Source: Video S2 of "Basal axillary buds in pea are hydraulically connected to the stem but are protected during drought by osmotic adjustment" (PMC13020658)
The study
The authors fix small cameras (optical dendrometers) to pea plants (Pisum sativum cv. Torsdag) and record the outlines of the axillary bud at node 2 and the adjacent stem, in well-watered plants and in plants denied water from day 20 to day 50 after sowing. Tissue area in profile is used as a proxy for turgor, alongside growth.

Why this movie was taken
It is one of five well-watered replicates (label W3, top right), watered to field capacity every 2 days. Stipules at node 2 were cut off on day 14 to expose the bud. Colour images, no fluorescent marker; one panel with stem and bud in profile. The black bar is a fixed paper strip used to correct for thermal expansion of the camera parts, not a scale bar; no scale is given. The number top left (17 to 53) appears to be plant age in days. Images were recorded every 5 min; the movie may not include every one. Glasshouse, 12 h light and 12 h dark.

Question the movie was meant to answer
How do the sizes of the bud and the adjacent stem change, over each day and over weeks, when water is not limiting?

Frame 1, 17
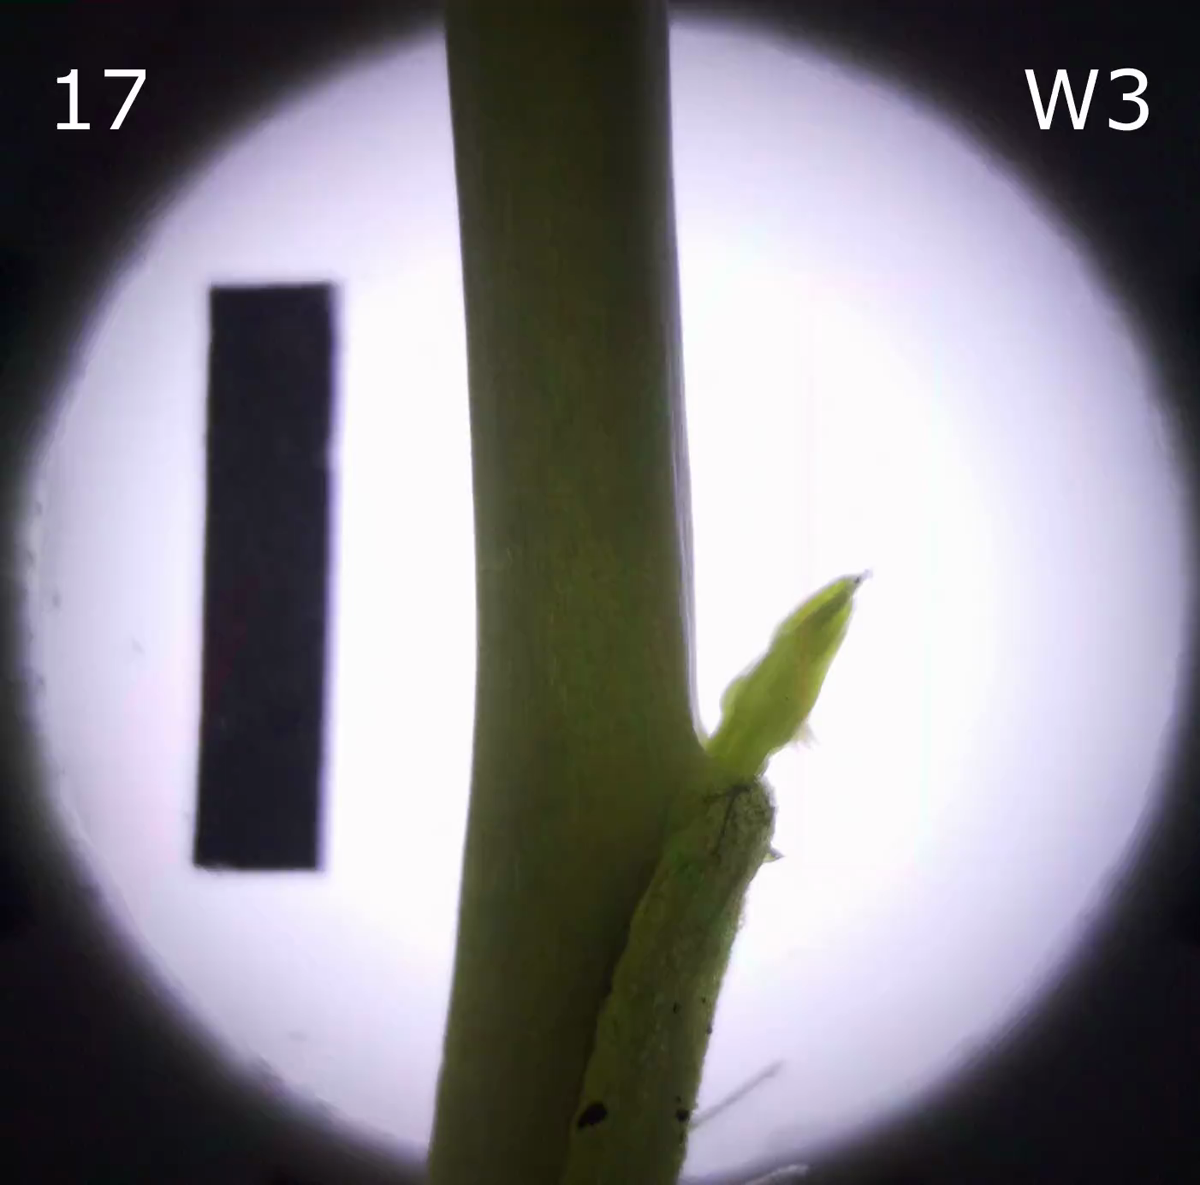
Node 2 of a pea shoot joins two tissues with different roles. The main stem carries water up through its xylem and is buffered by living cells around the vessels, while the axillary bud is a miniature shoot, a meristem wrapped in young leaves. In pea generally, low buds are often held back by auxin from the shoot tip, competition for sugars, and strigolactones, yet they remain alive and can grow if released.

Both tissues swell or shrink reversibly as water moves in or out of their cells. By day, transpiration usually puts xylem under tension and draws water from storage tissue; at night the cells refill. Growth differs because turgor stretches walls that yield irreversibly. Profile area combines the two, so daily oscillations must be separated from lasting gain, here with water freely supplied.

On day 17, three days after the stipules were removed, the bud is small, pointed and still closed, with its young leaves overlapping and no side shoot extended. Transmitted light passes through its thin tissue but barely through the thick stem. The blunt stump below is probably the trimmed leaf base. Smooth, full outlines fit hydrated tissue, but one frame cannot show whether the bud is arrested or slowly growing.

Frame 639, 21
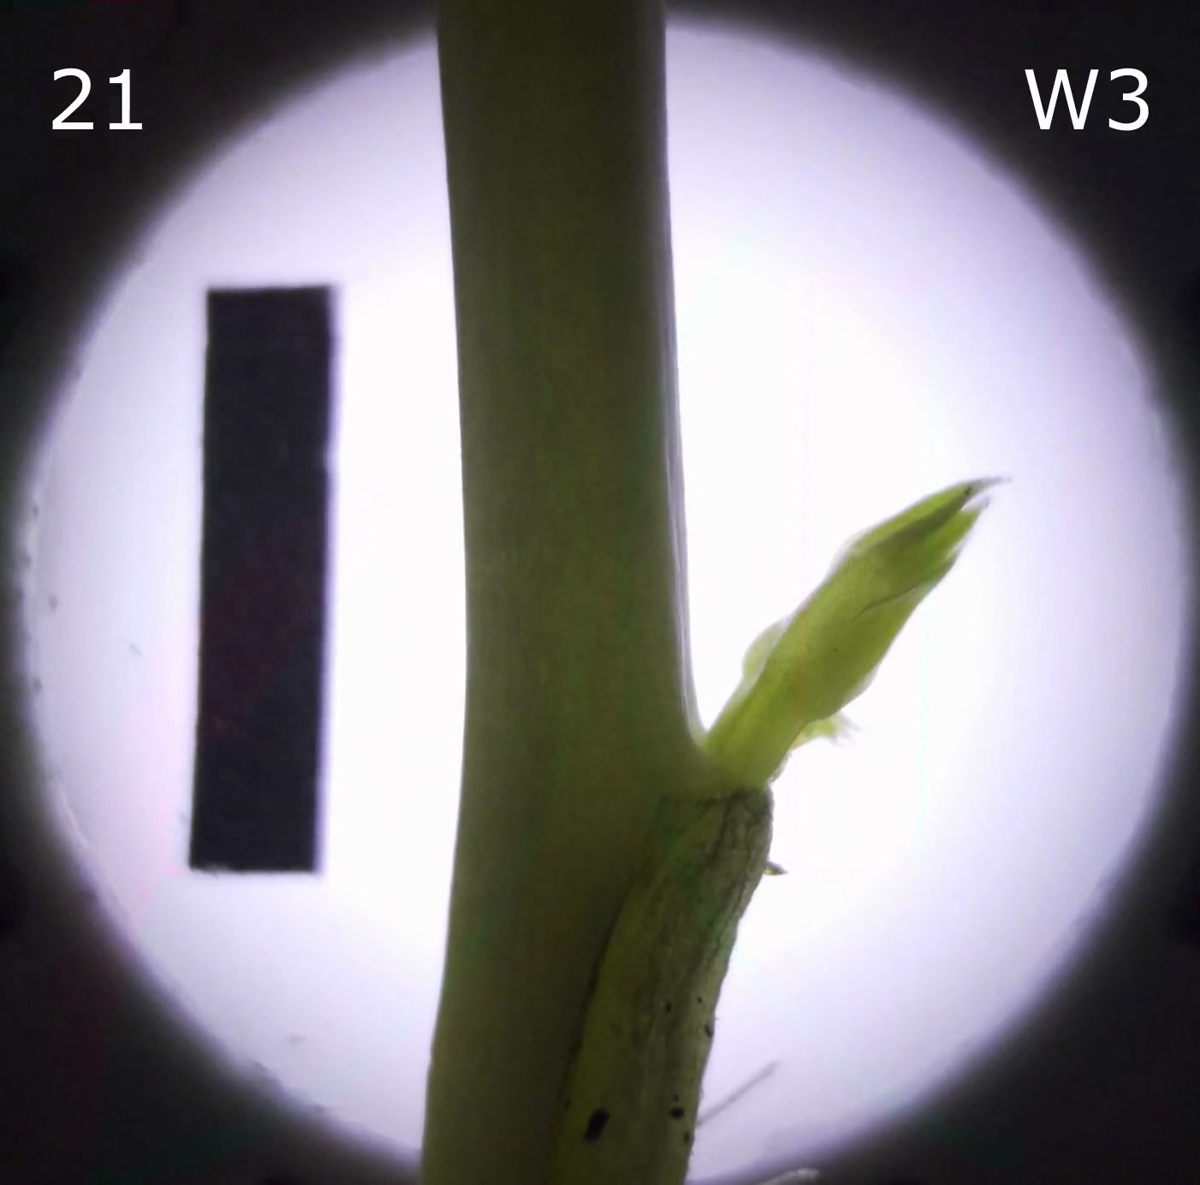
The bud is actively growing on day 17, then pauses: it lengthens by about 60% within that day, adds roughly another 5% on day 18, and holds nearly the same outline from day 19 to 21. Most of the day-17 gain comes in the light half of the day, judging by the daily warming shift of the reference strip. Ending about 1.7 times its starting length and never shrinking back, it gained more than reversible swelling would give, so its walls most likely yielded under turgor as cells expanded; any contribution from division cannot be seen.

The overlapping young leaves lengthen and part slightly at their tips, but no side shoot emerges. With water supplied and the bud still plump, lost turgor is an unlikely reason for the pause. Renewed inhibition from the main shoot is more probable, though untested here. In decapitated plants of this cultivar, strigolactone suppresses growth mainly after the first release of a bud, when sugar and cytokinin dominate (PMC10231355), which would fit a burst that stops. Removing the stipules may have prompted the burst.

The stem gains only 1–2% in width, so little thickening accompanied the bud's growth. The cut stump becomes more furrowed, probably as its tissue dries.

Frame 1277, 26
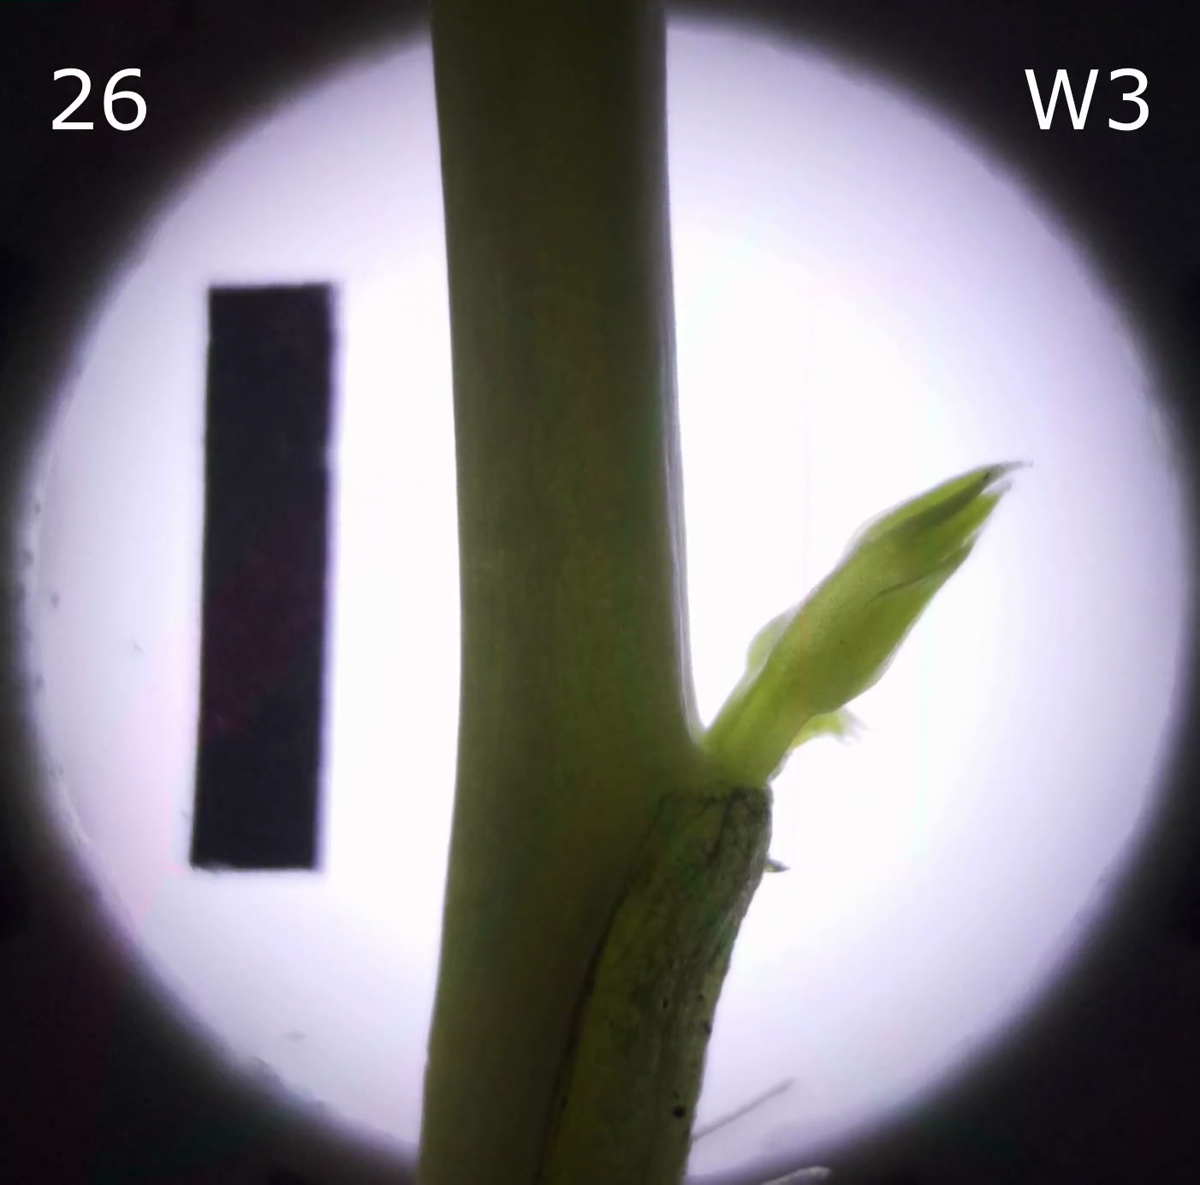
The bud has not fully stopped growing, but it now grows in small steps rather than continuously. It barely changes through day 22, gains about 2% around day 23, then lengthens about 4% within roughly seven hours of the light period on day 24 and holds that length to day 26, about 7% longer overall. Each gain is kept, which favours brief wall yielding over reversible swelling.

The leaves stay wrapped and no internode emerges, so the bud remains short of outgrowth. Partial restraint by auxin, strigolactones or limited sugar would explain a hydrated bud that grows only in short spurts, and growth in the light might reflect fresh sugar supply, but both are guesses.

The stem also widens slightly, by about 2–3%. It climbs a little each day and does not fall back to the previous day's width, so slow radial growth is more likely than better hydration. Its reversible daily swing is small, a few tenths of a percent as seen and up to about 0.8% if scaled to the strip's own daily change in width, narrower in the light and wider in the dark, as expected when daytime transpiration draws on stored water.

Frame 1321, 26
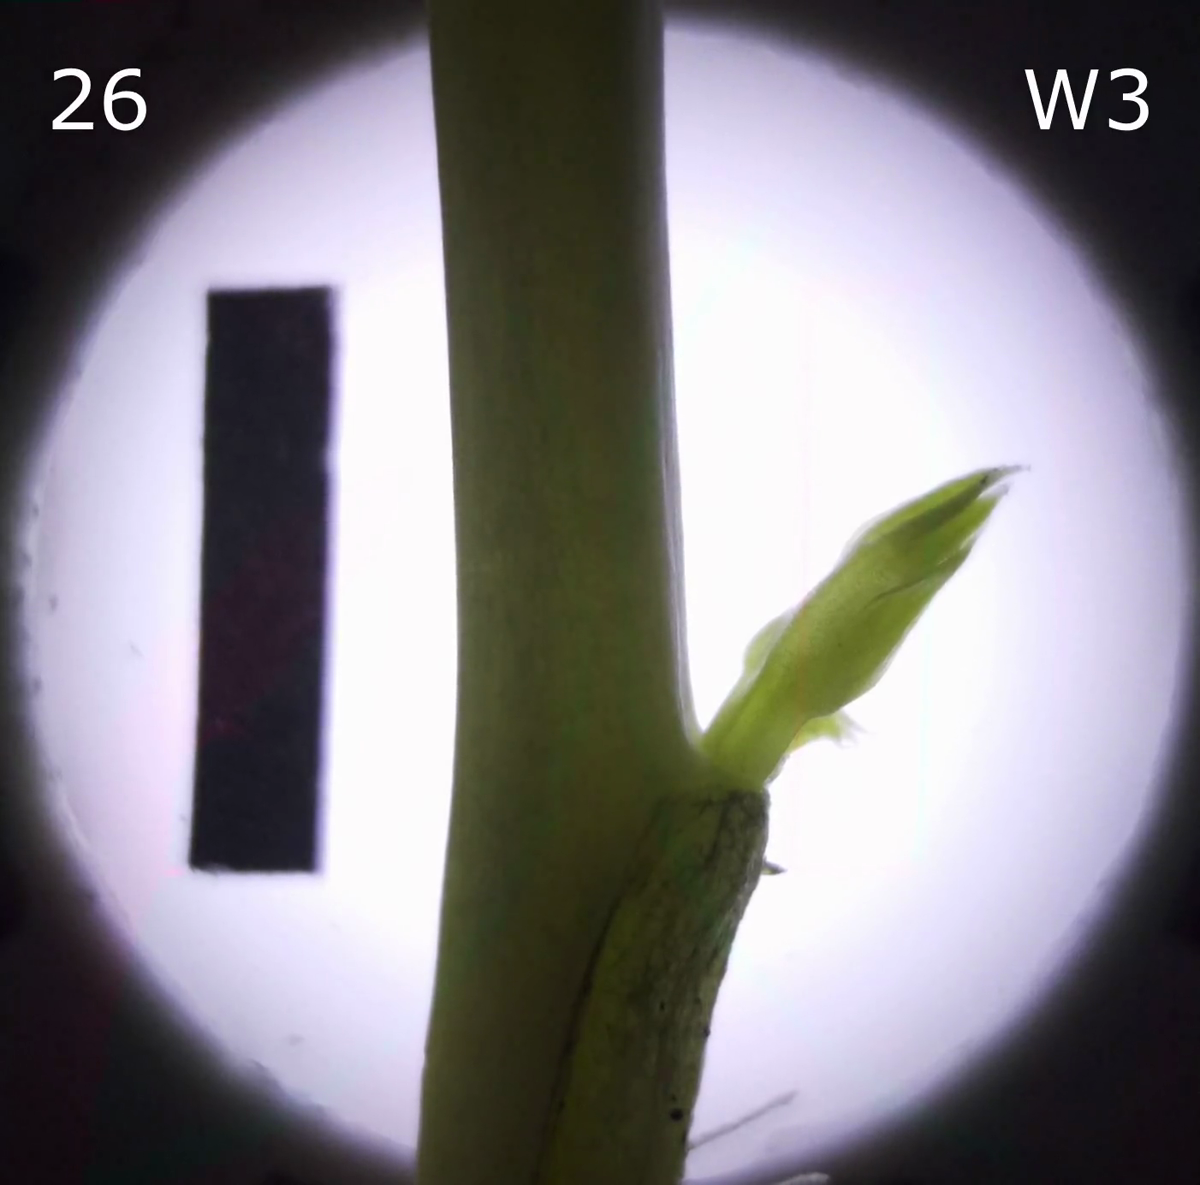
Over this part of day 26, from early morning to about mid-afternoon, neither the bud nor the stem visibly changes size, so water entering their cells probably kept close to water leaving them even after the lights came on. The bud keeps its length and plump outline, and its young leaves stay wrapped. The stem shifts slightly sideways in mid-morning, when the reference strip also makes its daily warming shift; both stem edges move together, so the stem is displaced rather than swollen.

This fits growth in spurts, with none falling in these hours. Any reversible shrinkage of the stem is below roughly 0.5%: its width rises about 0.3% as seen, but falls about 0.4% if scaled to the strip, so even the direction depends on the correction. In well-watered plants, root supply usually keeps daytime xylem tension mild, so storage cells give up little water. That is a likely reason here.

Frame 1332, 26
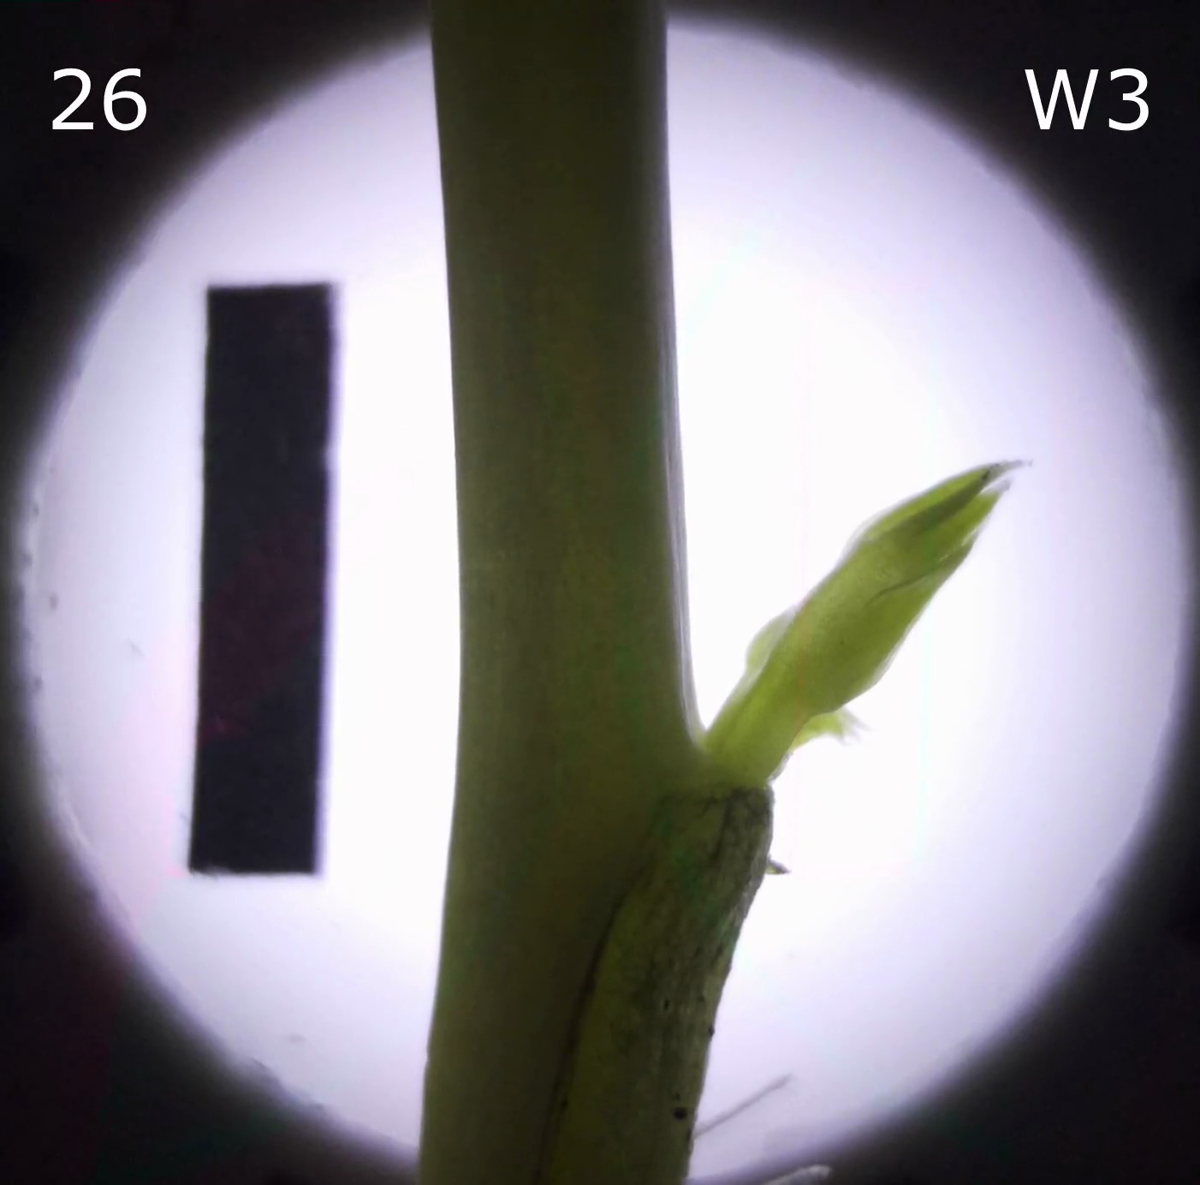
Neither the bud nor the stem measurably grows or shrinks over this further part of day 26, so their cells are probably still close to water balance. Both stem edges and the bud base shift sideways together by about 1–2% of the stem's width, leaving that width essentially unchanged. The reference strip does not follow sideways, and the move undoes the opposite shift made that morning, so it is probably a small reversible lean of the shoot or warming of its mount rather than tissue swelling.

The bud tip sits marginally higher, but the bud's length changes by no more than about 1%. The strip appears longer by a similar fraction, so this is not evidence of expansion. The young leaves remain wrapped and plump, consistent with a hydrated bud growing too slowly to register within hours. The interval covers only about two hours of the afternoon, so it says little about the full daily swelling cycle.

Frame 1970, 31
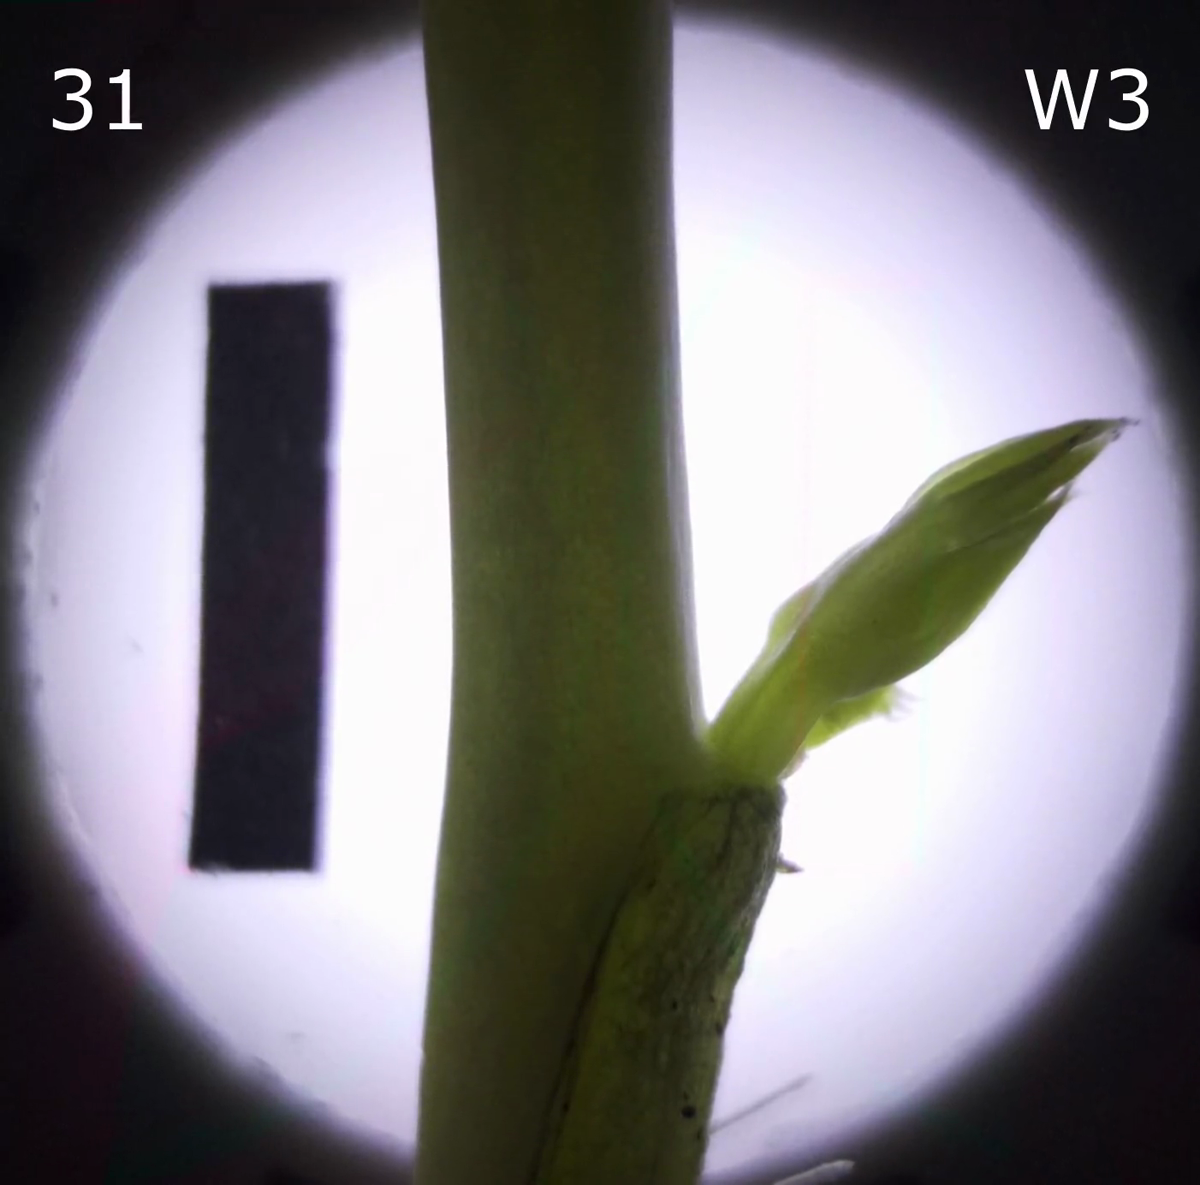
The bud has left its slow phase and is growing faster, which suggests that its restraint has weakened. It hardly changes through day 27, begins to lengthen around day 28, gains most between days 29 and 30, and adds little by the last frame. It ends nearly a quarter longer and visibly broader. An increase this large along both axes, sustained over days, points to irreversible wall yielding in the young leaves, probably with new cells added, though division is not visible. The leaf tips separate slightly and the bud tilts away from the stem from day 30, but no clear internode has emerged.

The bud also passes less light by day 30, consistent with thicker tissue or more chlorophyll. Declining auxin inhibition or better sugar supply could explain the acceleration, but both are guesses.

The stem widens gradually by about 6% while the reference strip stays constant. This strengthens the case for radial growth over reversible swelling as the cause of its earlier widening, although hydration may contribute.

